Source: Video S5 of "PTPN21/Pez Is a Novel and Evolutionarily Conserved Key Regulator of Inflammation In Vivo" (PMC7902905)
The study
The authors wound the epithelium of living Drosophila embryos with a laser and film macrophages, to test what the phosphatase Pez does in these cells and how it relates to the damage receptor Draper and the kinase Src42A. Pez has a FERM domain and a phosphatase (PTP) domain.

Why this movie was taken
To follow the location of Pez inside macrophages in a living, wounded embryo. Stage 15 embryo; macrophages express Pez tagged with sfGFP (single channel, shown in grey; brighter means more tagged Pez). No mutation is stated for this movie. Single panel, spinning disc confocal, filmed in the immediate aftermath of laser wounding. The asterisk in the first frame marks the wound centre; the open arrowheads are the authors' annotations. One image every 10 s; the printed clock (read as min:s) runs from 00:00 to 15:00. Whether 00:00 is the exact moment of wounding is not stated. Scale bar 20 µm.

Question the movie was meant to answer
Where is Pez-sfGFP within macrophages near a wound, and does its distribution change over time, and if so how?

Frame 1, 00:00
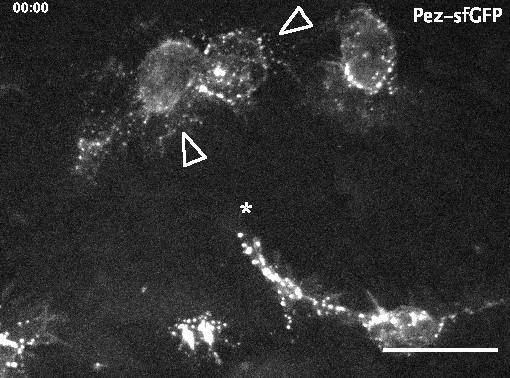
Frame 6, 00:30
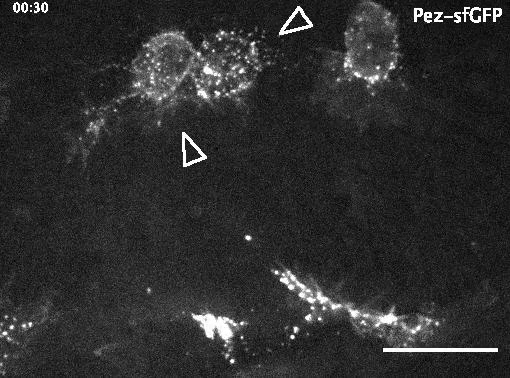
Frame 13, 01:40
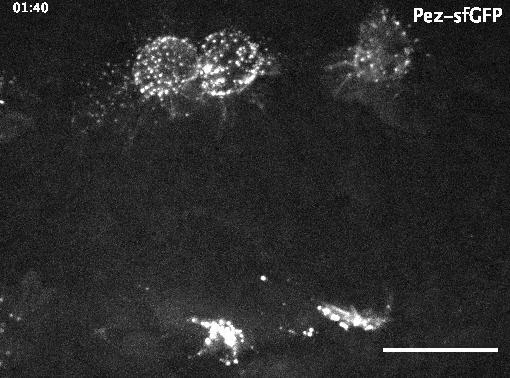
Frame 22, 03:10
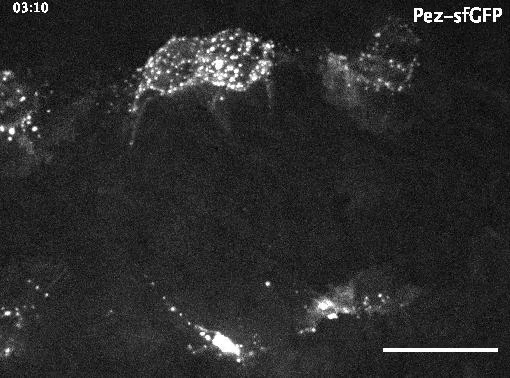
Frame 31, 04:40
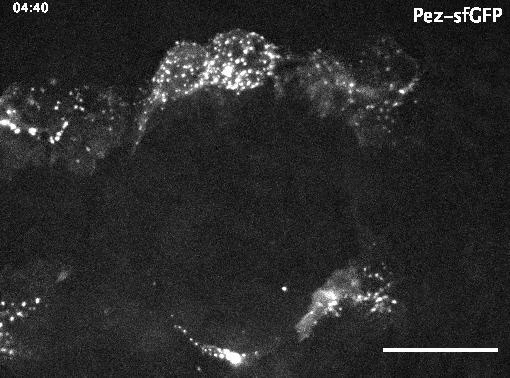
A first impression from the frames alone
Peripheral Pez puncta vanish within about 30 s while a neighbouring cell body turns from diffuse to densely punctate. Seen: at 00:00 small puncta are scattered through the outer lamellae and one body is mostly diffuse while its partner is already punctate. By 00:30-01:20 the peripheral puncta thin out and the diffuse body fills with bright puncta, and both bodies are densely punctate by 01:40-03:10. Known: damage signalling by hydrogen peroxide and Src-family kinases can act within minutes or less. Inference: either existing clusters are hauled inward or cytosolic Pez is recruited to clusters or endosomes soon after damage. The partner began in the other state, so the starting point seems set cell by cell.

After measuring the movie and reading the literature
Pez in one macrophage gathers into bright spots
In one of three fly macrophages examined next to a fresh wound, tagged Pez in the cell body changes within about 90 seconds from an even glow to many sharp bright spots while the cell's thin outer skirt withdraws; whether the wound causes this is untested.

Untested first: this is one movie with no pre-wound frames, no unwounded Pez-sfGFP movie and no z-stack, so nothing here shows that the wound causes the change.

Pez is a phosphatase that fly macrophages need in order to reach wounds. The source paper reports that wounding stimulates Pez spots in the thin outer lamella, that these flow into the cell body, and that spot number and the share in the body are higher at five minutes.

In Video S5 two macrophages touch above the wound. The left body starts as an even glow and gains many spots: 2 to 19 in its centre over 90 s, with a threefold rise in spot contrast. The right body starts spotted and gains modestly. A third nearby cell does not follow. So the clear conversion is seen in 1 of 3 cells. The claim about the periphery is overstated: the wound-facing lamella empties in 30 s, but the left lamella keeps about half its spots then, and the whole sheet fades as it withdraws.

Three explanations compete. The first is that Pez already in the body gathers onto spots. The left-body total falls 5% while the diffuse part falls and the spot part rises, and after 20 s the body pattern hardly moves while the lamellar pattern travels inward at about 0.09 um/s, near the published speed. The second is import from the lamella. It probably contributes, since the central mean rises by about 30%, and hidden balance between import and loss cannot be excluded. The third is focus or shape. The early dim spots are as narrow as the late bright ones and the body edge is equally sharp, whereas blurring the late frame to match the early contrast nearly doubles spot width. That rules out simple blur, but not a change in the section being imaged as the cell rounds; it shifts 8 and then 4 px in the first two intervals.

Evidence against a special event in the left cell should be weighed: spots in the right cell also brighten (60% of tracks against 79%). My first tracking test was too short-ranged to detect the published transport and was replaced.

I put gathering in place at about 50%. The published mutant counts tie extra spots to Draper and Src42A, yet the one src42A cell shown also looks more spotted with time by eye. The left cell later loses spots as it dims, which may or may not be reversal.

The nearest work is the source paper itself. Fast FERM-dependent exchange of the mammalian relative between cytoplasm and membrane is also known. What is left as new is one cell's body conversion and its timing, worth repeating with stacks before interpretation.

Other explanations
1. Rounding or depth change brings a spotted cortex into the imaged section (25%). For: area -14% in 90 s, early movement of 8 and 4 px, edge slope rising, projection not stated for this movie. Against: not simple blur; body total roughly constant; movement stops at 20 s while spots keep rising. Only a z-stack would settle it.
2. Lamellar clusters hauled inward fill the body (20%). For: stated by the paper; lamellar pattern flows inward at about 0.09 um/s; left-lamella signal falls about 87k in 90 s; central mean rises. Against: whole left-body total does not rise; no inward bias of body spots. Import balanced by bleaching, export or loss from the section is possible: left body plus left lamella together lose about 100k in 90 s, and the right body gains about 55k.
3. Motion, bleaching or gain artefact (5%). Against: background flat, spots not widened in the moving frames, cells change in opposite directions.
Separate question of cause: wound signal, laser effect or spontaneous change. Not testable here. One src42A cell in Fig 3I looks diffuse at 0 s and more spotted at 150 s by eye, while the paper's counts show no wound-induced rise in src42A mutants.

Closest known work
Nearest: PMC7902905 (opened, source). Same protein, cells and wound: more puncta, larger cell-body share at 5 min, inward flow. Left as new: 1 cell whose body goes from diffuse to spotted within 90 s without a rise in whole-body signal.
PMC4111557 (opened, passages): mammalian PTPD1 (PTPN21) exchanges between cytoplasm and membrane (FRAP half-time 10-15 s), membrane location needs FERM, transient on EGF-induced endocytic structures. Same: fast recruitment from a diffuse pool. Differs: cancer cells, EGF, no wound.
PMC11956869 (opened, passages): Pez promotes Merlin condensates through membrane PI4P in fly epithelia. Differs: Merlin forms the condensates, no wound.
PMC4503800 (opened, word search only, no match for clusters or puncta): Draper and Src42A in wound response.
PMC10901363, PMC6584639, PMC10665201 (listing only, not opened): PTPN21 autoinhibition; PTPN21 and kinesin transport; crowding-driven condensation.

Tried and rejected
- First tracking argument withdrawn: links were limited to 4.5 px per frame, so it could not see the published speed (6.9 px per frame). Repeated at 9 px with pattern correlation and the lamella as a positive control.
- Edge slope as a focus test: rises with spot contrast, confounded by rim spots; replaced by spot width and spot-suppressed edge width.
- "The body shifts about 4 px" was an underestimate; pattern correlation gives 8 then 4 px.
- Low-threshold peripheral counts were noisy; replaced with an empty-field control.
- First long time course lost the left cell; redone.
- All cells respond: rejected, 1 of 3.
- Draper-eGFP parallel: boxes later lose moving cells. Cytosolic GFP: no rise, but a weak control.

